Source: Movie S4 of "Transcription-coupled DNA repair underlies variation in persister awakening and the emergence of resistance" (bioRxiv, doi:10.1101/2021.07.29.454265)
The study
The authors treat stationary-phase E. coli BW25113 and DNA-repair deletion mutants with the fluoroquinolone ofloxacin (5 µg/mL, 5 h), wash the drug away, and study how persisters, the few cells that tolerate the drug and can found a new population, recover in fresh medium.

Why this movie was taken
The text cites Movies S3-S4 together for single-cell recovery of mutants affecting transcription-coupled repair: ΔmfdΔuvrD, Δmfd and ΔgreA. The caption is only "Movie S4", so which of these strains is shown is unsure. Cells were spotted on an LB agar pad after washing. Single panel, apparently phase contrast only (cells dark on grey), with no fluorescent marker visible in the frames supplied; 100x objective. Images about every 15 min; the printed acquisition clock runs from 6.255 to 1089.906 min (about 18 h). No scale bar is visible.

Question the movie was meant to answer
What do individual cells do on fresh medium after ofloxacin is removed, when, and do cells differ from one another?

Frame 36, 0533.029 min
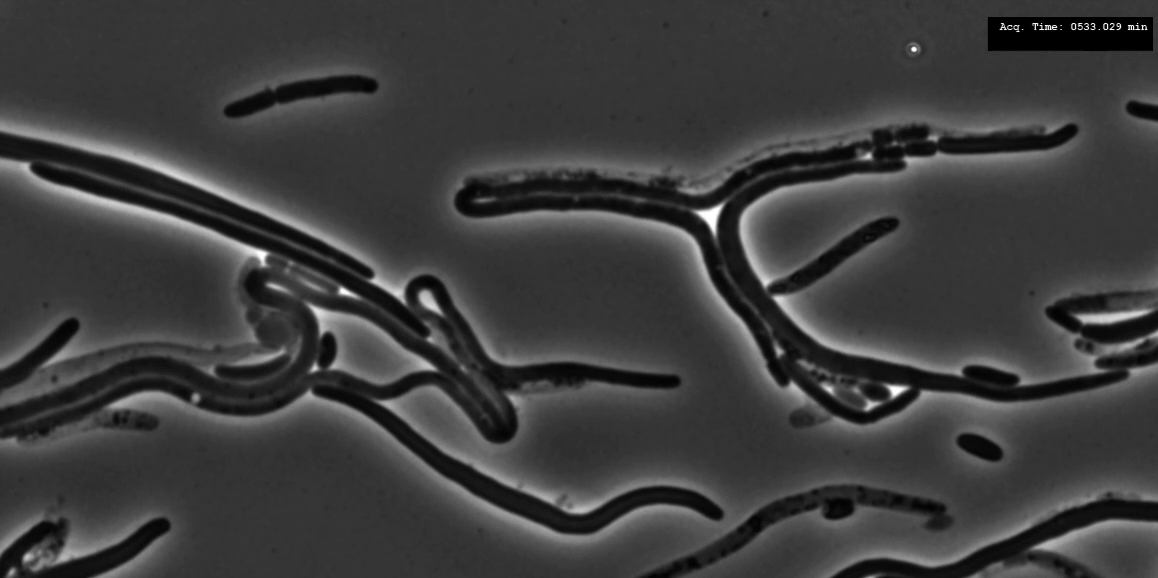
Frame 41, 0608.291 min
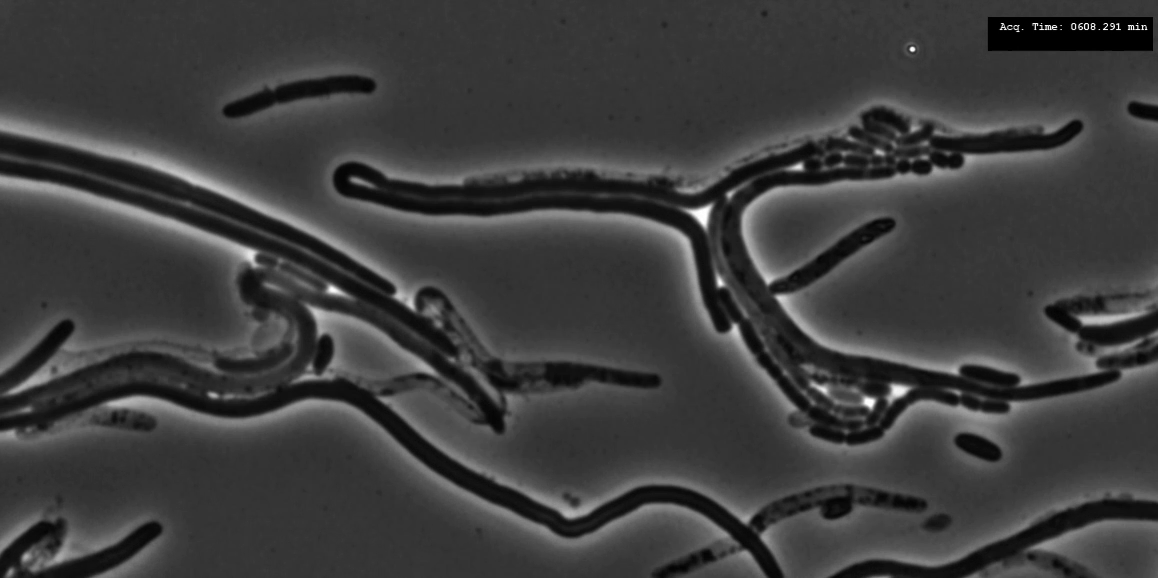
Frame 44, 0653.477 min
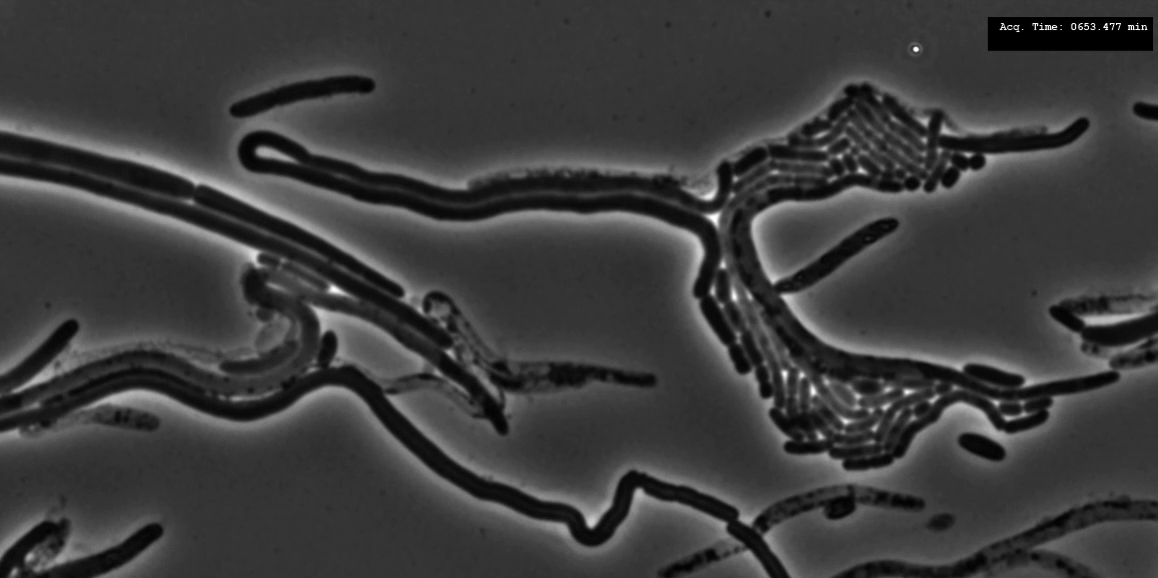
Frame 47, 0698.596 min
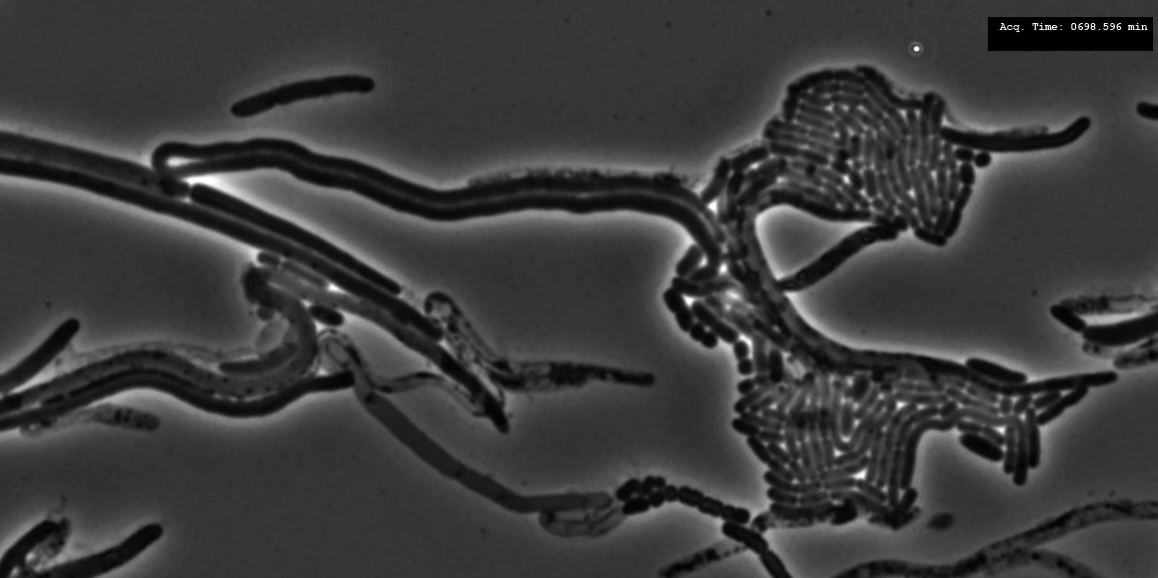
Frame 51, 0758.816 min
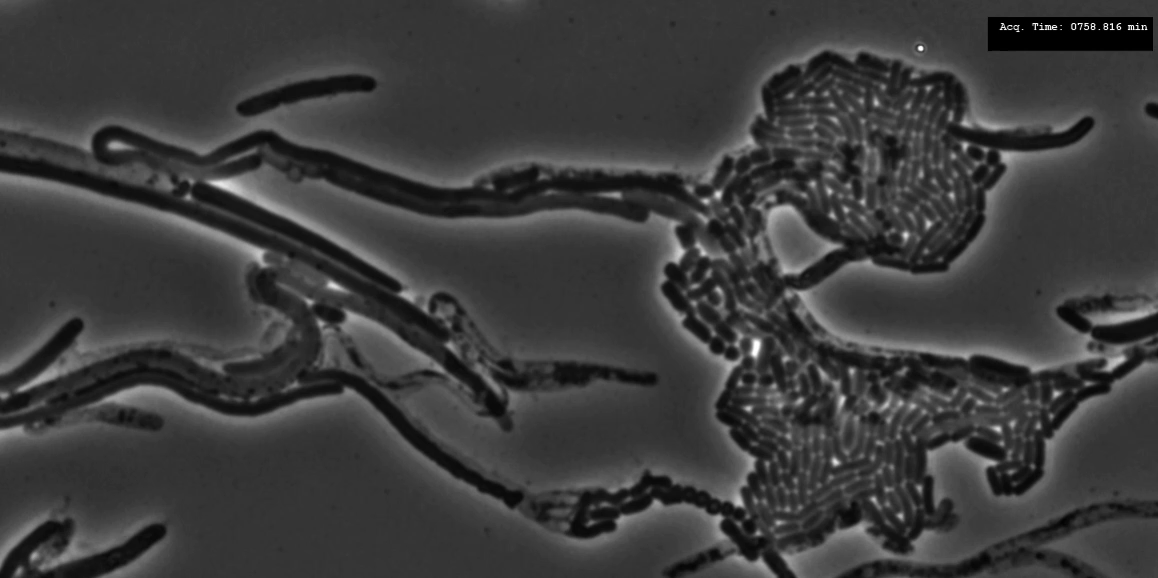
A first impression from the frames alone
The terminal piece of the founding filament stays a single rod while the segments next to it build a colony. Septation cuts the outer stretch of this filament into short cells by about 518-533 min and leaves one longer piece at the tip. Over the next nine hours the short cells build a microcolony, but the tip piece stays dense, similar in length and without a clear division. Growth stops for it long before the population arrests at about 760-890 min, so shared starvation cannot explain it. The notes say the 'ends' of the filament recovered, but here the outermost end did not; the founders lay just inside it. Chromosome damage, missing DNA or old-pole aggregates may have been confined to the terminal compartment. If so, septation would separate bad from good parts of one cytoplasm. This is inference.

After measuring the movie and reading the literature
One filament end stalls while neighbours found colony
When one drug-damaged E. coli filament cut itself up, the piece at one end grew a little and then stalled with no division seen, while pieces further in and the piece at its other end multiplied into colonies.

After ofloxacin, some E. coli grow into long filaments that later cut themselves into short cells. Did the outermost piece of one such filament really stall while its neighbours founded a colony?

Yes, for this piece; but only 2 of 5 terminal pieces I could follow stalled, and why is untested. No movie carries a DNA, SOS, aggregate or pole-age marker, and I did not view every frame at high zoom.

What is seen. The filament beside the founder dies at frames 27-28 and leaves a ghost. The founder slides along it, and its tip passes the ghost's end at frame 33. At frame 34 a constriction sets off a terminal piece. In the zoomed frames to 73 no further constriction appears, while cells further in become a colony. The piece first grows, from 133 to 158 px by frame 42, then levels off and appears to shorten to 144 px. Its outer third stays dark. Its inner third pales late, but only back to its brightness at frame 34, so loss of viability is not shown. The plateau, at about 623 min, comes while the colony is still enlarging by eye; my automatic colony area failed, so this timing argument is visual.

What narrows the claim. The segment next to the tip made two short cells that also stalled, and the filament's long middle pales or lyses later. The founder's opposite terminal piece divides at frames 39-43 and feeds the lower colony. In S3 the right terminal piece of the middle founder grows from about 57 to 69 px and shows no division from 755 to 1086 min, though later crowding leaves a late division open; its left end divides. In S1 the one terminal piece followed divides. S2 is too crowded.

Reading (inference, about 55%): septation delivered compartments of unequal viability, most simply through unequal chromosome content or repair. A lasting division block or old-pole damage remains possible. Terminal position by itself does not decide fate.

In the passages and in Figs 2 and 4, the source paper scores whole persisters, not segments; its supplement had no matching text. The nearest paper opened, PMC6414640, uses the same treatment and reports multiple septation with many daughters replicating. Under sub-inhibitory ciprofloxacin, filament tips bud off viable cells. Mixed segment fate is thus of a known kind. What is left is a small description: in both founders traced at both ends (2 of 2), one end stalled and the other divided, which chance could give. A blind count with pole-age and nucleoid labels would decide.

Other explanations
1. Lasting division block or late repair without death: about 20%. For: rod intact and dark. Against: elongation stopped too.
2. Old-pole damage or aggregates in one end: about 12%. For: 1 of 2 ends stalled in each of the 2 founders traced at both ends. Against: pole age unknown; chance gives this often (inference: about 1 in 4 if each end stalls independently at 2 in 5).
3. Hindrance by ghost debris: about 5%. Against: it grew 19% while attached, and no ghost lies beside the S3 piece when its septum forms.
4. Shared starvation as the cause: about 5%. Against: plateau precedes the end of visible colony growth. Limit: this rests on the eye, since the area proxy failed.
5. Misidentification, or cells fed to the colony unseen: about 3%. Against: checks. Limit: not every frame viewed.

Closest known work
Nearest, opened at keyword passages: PMC6414640. Same drug, dose and time in E. coli MG1655; 17 persisters; filaments septate at several sites and 'many of the resulting daughter cells continue to replicate', which implies some do not (inference). It also cites Bos and coworkers: pole buds grow while the parent filament dies. Same: mixed fate of pieces of one filament. Different: in the passages read no terminal piece is followed.
PMC9839882 (opened at keyword passages): sub-inhibitory ciprofloxacin, repeated budding mainly at filament tips, short daughters divide normally. There the tips yield viable cells.
PMC10410211 (abstract opening only): survival and nucleoid length between cells.
PMC11578582, PMC12802146 (abstract openings only): old-pole daughters or aggregates and growth, not after filamentation.
What is left as new: a description of one end stalling while the opposite end of the same filament divides, in 2 founders.

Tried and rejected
Rule 'outermost ends fail': rejected, 3 of 5 terminal pieces divide. 'Completely static': rejected, 19% early growth. 'Stays dense': only the outer part, and inner brightness is not monotonic. Bead-based drift correction failed after fr 44 when the colony entered the window. Colony area proxy rose to fr 46 and then fluctuated because its box filled; dropped. S3 lengths were read by eye, not traced. Searches did not return the multinucleated-filament or ofloxacin single-cell papers.

